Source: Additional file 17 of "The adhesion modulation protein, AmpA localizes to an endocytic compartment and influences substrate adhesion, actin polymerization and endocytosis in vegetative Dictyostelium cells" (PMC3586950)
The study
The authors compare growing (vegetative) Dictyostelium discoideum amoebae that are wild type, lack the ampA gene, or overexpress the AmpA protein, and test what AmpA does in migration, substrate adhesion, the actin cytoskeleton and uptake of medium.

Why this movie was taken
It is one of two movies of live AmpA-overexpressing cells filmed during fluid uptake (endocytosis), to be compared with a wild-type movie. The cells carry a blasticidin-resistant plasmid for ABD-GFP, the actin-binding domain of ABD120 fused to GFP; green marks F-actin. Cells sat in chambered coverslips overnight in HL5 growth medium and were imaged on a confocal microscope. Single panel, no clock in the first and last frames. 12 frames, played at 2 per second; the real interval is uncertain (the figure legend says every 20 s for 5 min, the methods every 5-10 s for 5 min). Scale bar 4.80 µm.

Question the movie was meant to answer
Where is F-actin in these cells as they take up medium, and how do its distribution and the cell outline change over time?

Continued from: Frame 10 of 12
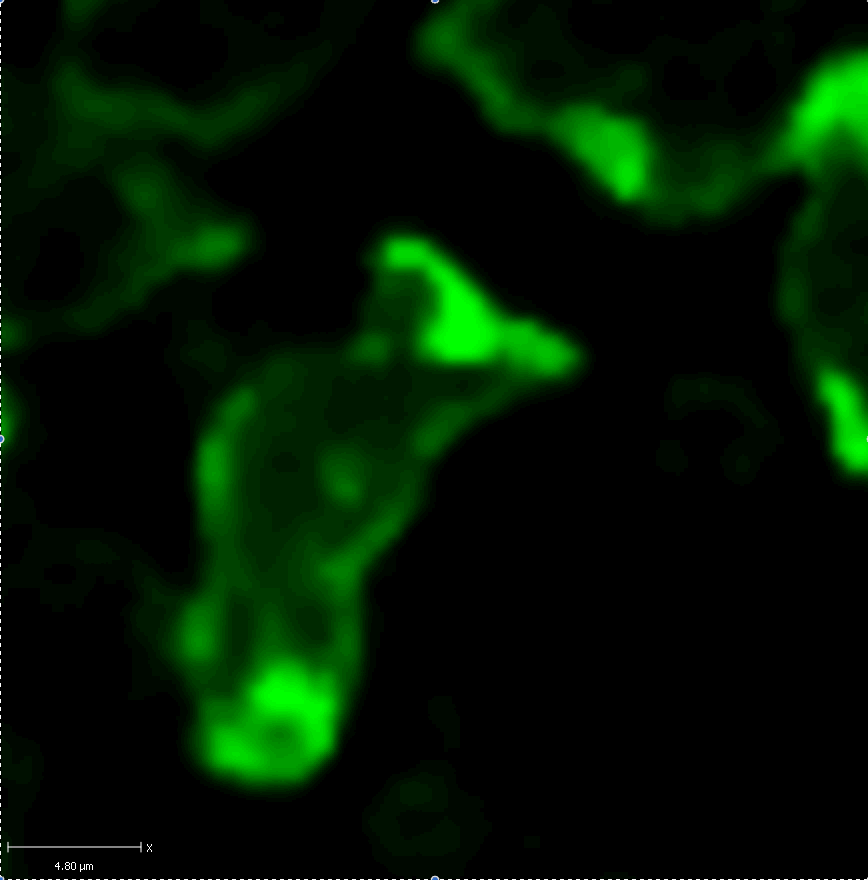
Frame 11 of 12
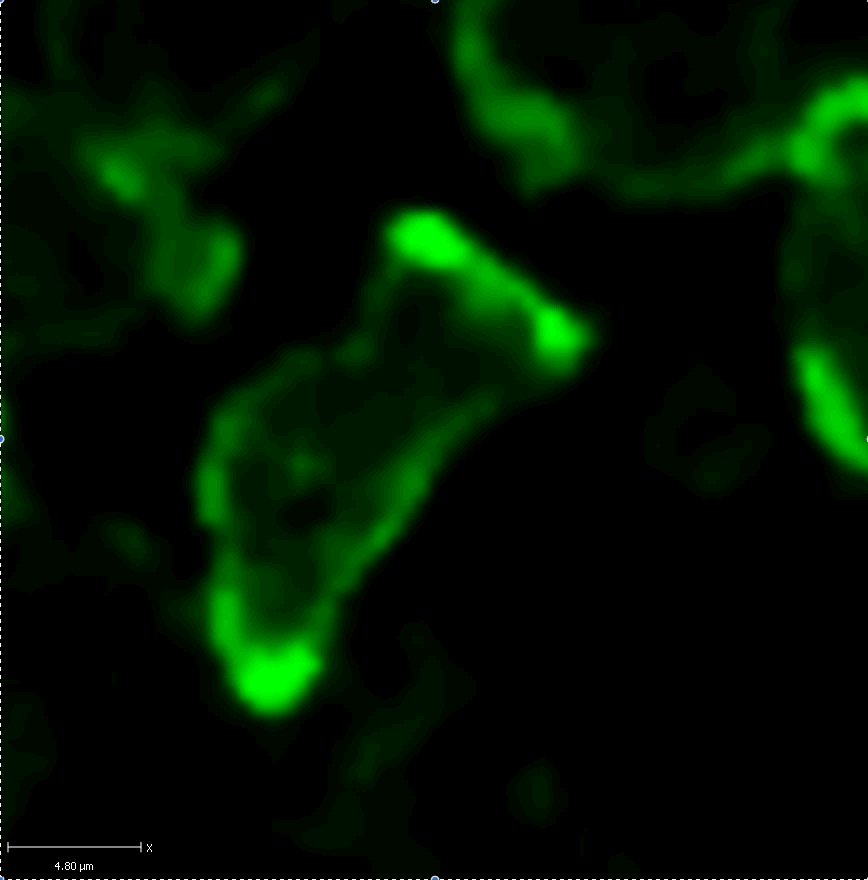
The central cell pulls in its lower end and broadens the opposite one, becoming a wedge with a wide upper-right front and a narrow lower end. The lower F-actin ring collapses into a solid cap about 3 µm wide as that edge withdraws about 2.5 µm and dense F-actin there falls by about another third, probably through network disassembly and myosin II-driven contraction. Neither an F-actin-coated vesicle nor a clear medium-dark vacuole appears behind the cap, so the failing-cup reading gains: the cup probably regressed into the body, although a macropinosome may have left the section. The deeper spot fades beside a small dark speck, but such specks occur in several earlier frames and cannot be traced to the ring.

At the upper right, the cell disassembles its central block and keeps F-actin along a straight front about 8 µm long, densest at both corners. The front's middle advances about 1-1.5 µm while dim cytoplasm lies behind it, favouring a broad pseudopod over a closing cup. This advance halves the gap to the cell above, to about 2 µm.

The left-margin cell blunts its pointed tip into a curved F-actin rim, and the right-hand neighbour's lower patch lengthens and pushes out about 1 µm.

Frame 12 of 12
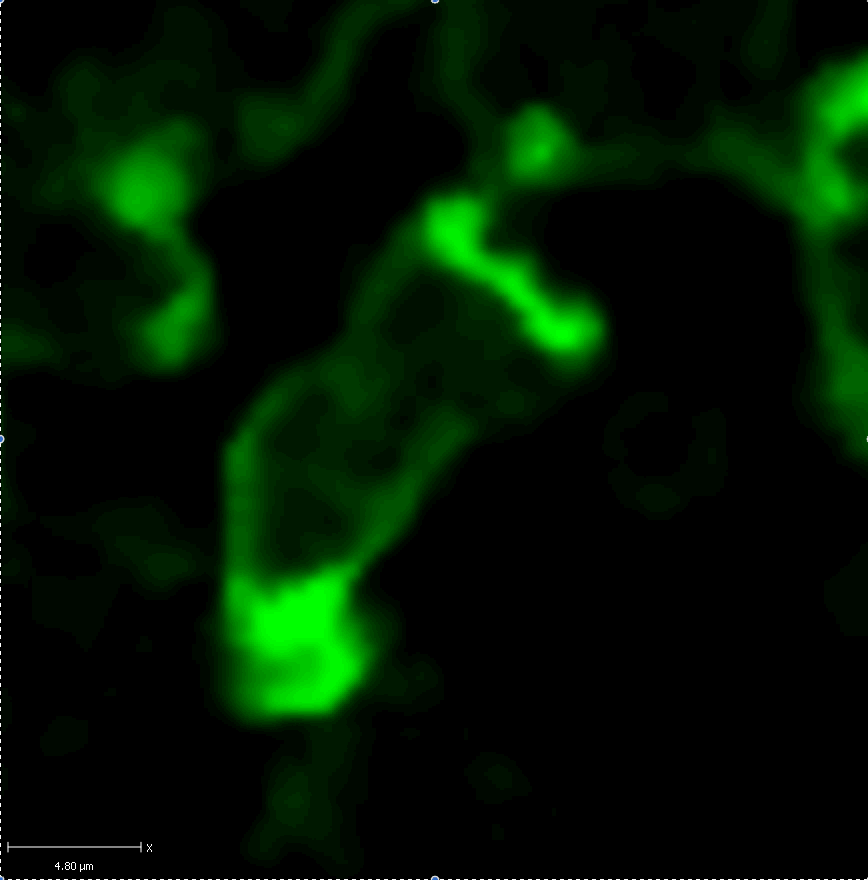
The central cell rebuilds its lower actin domain after the collapse, so this end has not become a settled rear. The F-actin cap grows from about 3 to 5 µm across, mostly sideways and inward, while its outermost edge stays put, and its dense F-actin more than doubles. It now has a dense inner block and an arm curving around a dimmer pocket about 2 µm wide, weakly bounded on the left. Renewed Arp2/3-driven assembly is probable; the shape fits another cup or folded ruffle in section, with no sealed vesicle.

At the opposite end, the front thins in the middle while both corners stay dense and project slightly, making a very shallow hollow. That keeps a broad cup possible alongside a pseudopod. Its upper corner comes up against the cell above, closing a gap of about 2 µm; whether the membranes touch is below what this section can resolve. Between the two ends, the left flank draws in about 1 µm and straightens, consistent with cortical tension.

The left-margin cell sets two dense patches on either side of a hollow. The right-hand neighbour loses most of its lower patch as that edge retreats. Across the movie, F-actin concentrates in persistent domains that repeatedly remodel, but completed uptake is never demonstrated.

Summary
Growing *Dictyostelium* amoebae use Arp2/3-branched actin both to crawl and to shape cups that gulp medium, while a thinner myosin II-containing cortex holds and retracts the remaining surface; this division of labour is known from other work. Eleven intervals pass, about 1-4 min depending on which stated interval is right, so I use frame numbers.

In frame 1 the central cell has three dense F-actin domains. The left one shuts down over frames 2-4, when the cell's total dense F-actin roughly halves before recovering, and from frame 7 the cell is elongated between two opposed domains joined by a faint cortex. The lower domain splits (4), spreads (5-6), forms a cup-like V (8), fills (9), becomes a ring (10), collapses (11) and rebuilds around a dim pocket (12). The upper-right domain goes from blunt lobe to fork, crescent, Y (8-9) and broad front with dense corners (11-12), whose upper corner comes up against the cell above (12). Neighbouring cells gain and lose patches similarly fast. Local assembly, disassembly and cortical contraction probably drive these changes.

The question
The movie answers this partly. F-actin concentrates in a few dense, micrometre-scale domains at the cell edge, mainly on protrusions and cup-like folds, with weak cortex between them and little signal in the cytoplasm (frames 1, 7, 12). The domains persist but change shape at every interval, and the outline follows: the central cell goes from three-sided to two-ended and elongated (1, 4, 7, 12). Frames 8-10 best resemble a macropinocytic cup, with rims moving out over a static base as in other *Dictyostelium* cells (PMC5154761), but frame 11 shows collapse without a visible vesicle. In the paired movie of an overexpressing cell, a similar V becomes a thick ring and then a clear dark vacuole appears behind the rim; that last step is missing here. Without a fluid marker or z-stack, uptake is not demonstrated. The wild-type movie also shows a cell with changing lobes and rings, its F-actin dimmer and more even, but it is one cell and display settings may differ, while dense patches here are saturated. What AmpA changes needs measurements of many cells.

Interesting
1. The central cell goes from three actin domains to two opposed ones (1-7). The observation is firm, and two to three domains is usual: other cells average 2.7 PIP3 domains (PMC7614961). Competition for limited actin, Ras or PIP3 activity is a guess this movie does not support: when the left domain vanished (2-4) the others showed no lasting gain, and both then grew together (4-6). Image Ras or PIP3 reporters with F-actin in 3D, and test whether activating one site optogenetically weakens the others.

2. The lower domain passes through cup-like shapes and rebuilds after collapse (8-12). It may be a site of repeated, possibly abortive, macropinocytosis; in other cells some cups fade or fail, and a domain left after closure can yield further macropinosomes (PMC7614961). Confidence is low to moderate, since folded ruffles or focal shifts could look alike. Fast volumetric imaging with fluorescent dextran would count sealed and failed cups, compared with wild type.

3. F-actin gain and edge movement often separate: the right lobe advances while losing F-actin (4), the crescent thickens as its front slips back (6), and a dense cap remains as the lower edge retracts (11). Weak adhesion, membrane tension or myosin II contraction could explain this; cells lacking AmpA adhere more strongly (PMC9197732), so weaker adhesion with excess AmpA is plausible but untested here. The mismatch is moderately certain, its cause unknown. Combine interference reflection microscopy, a myosin II reporter and actin photobleaching.

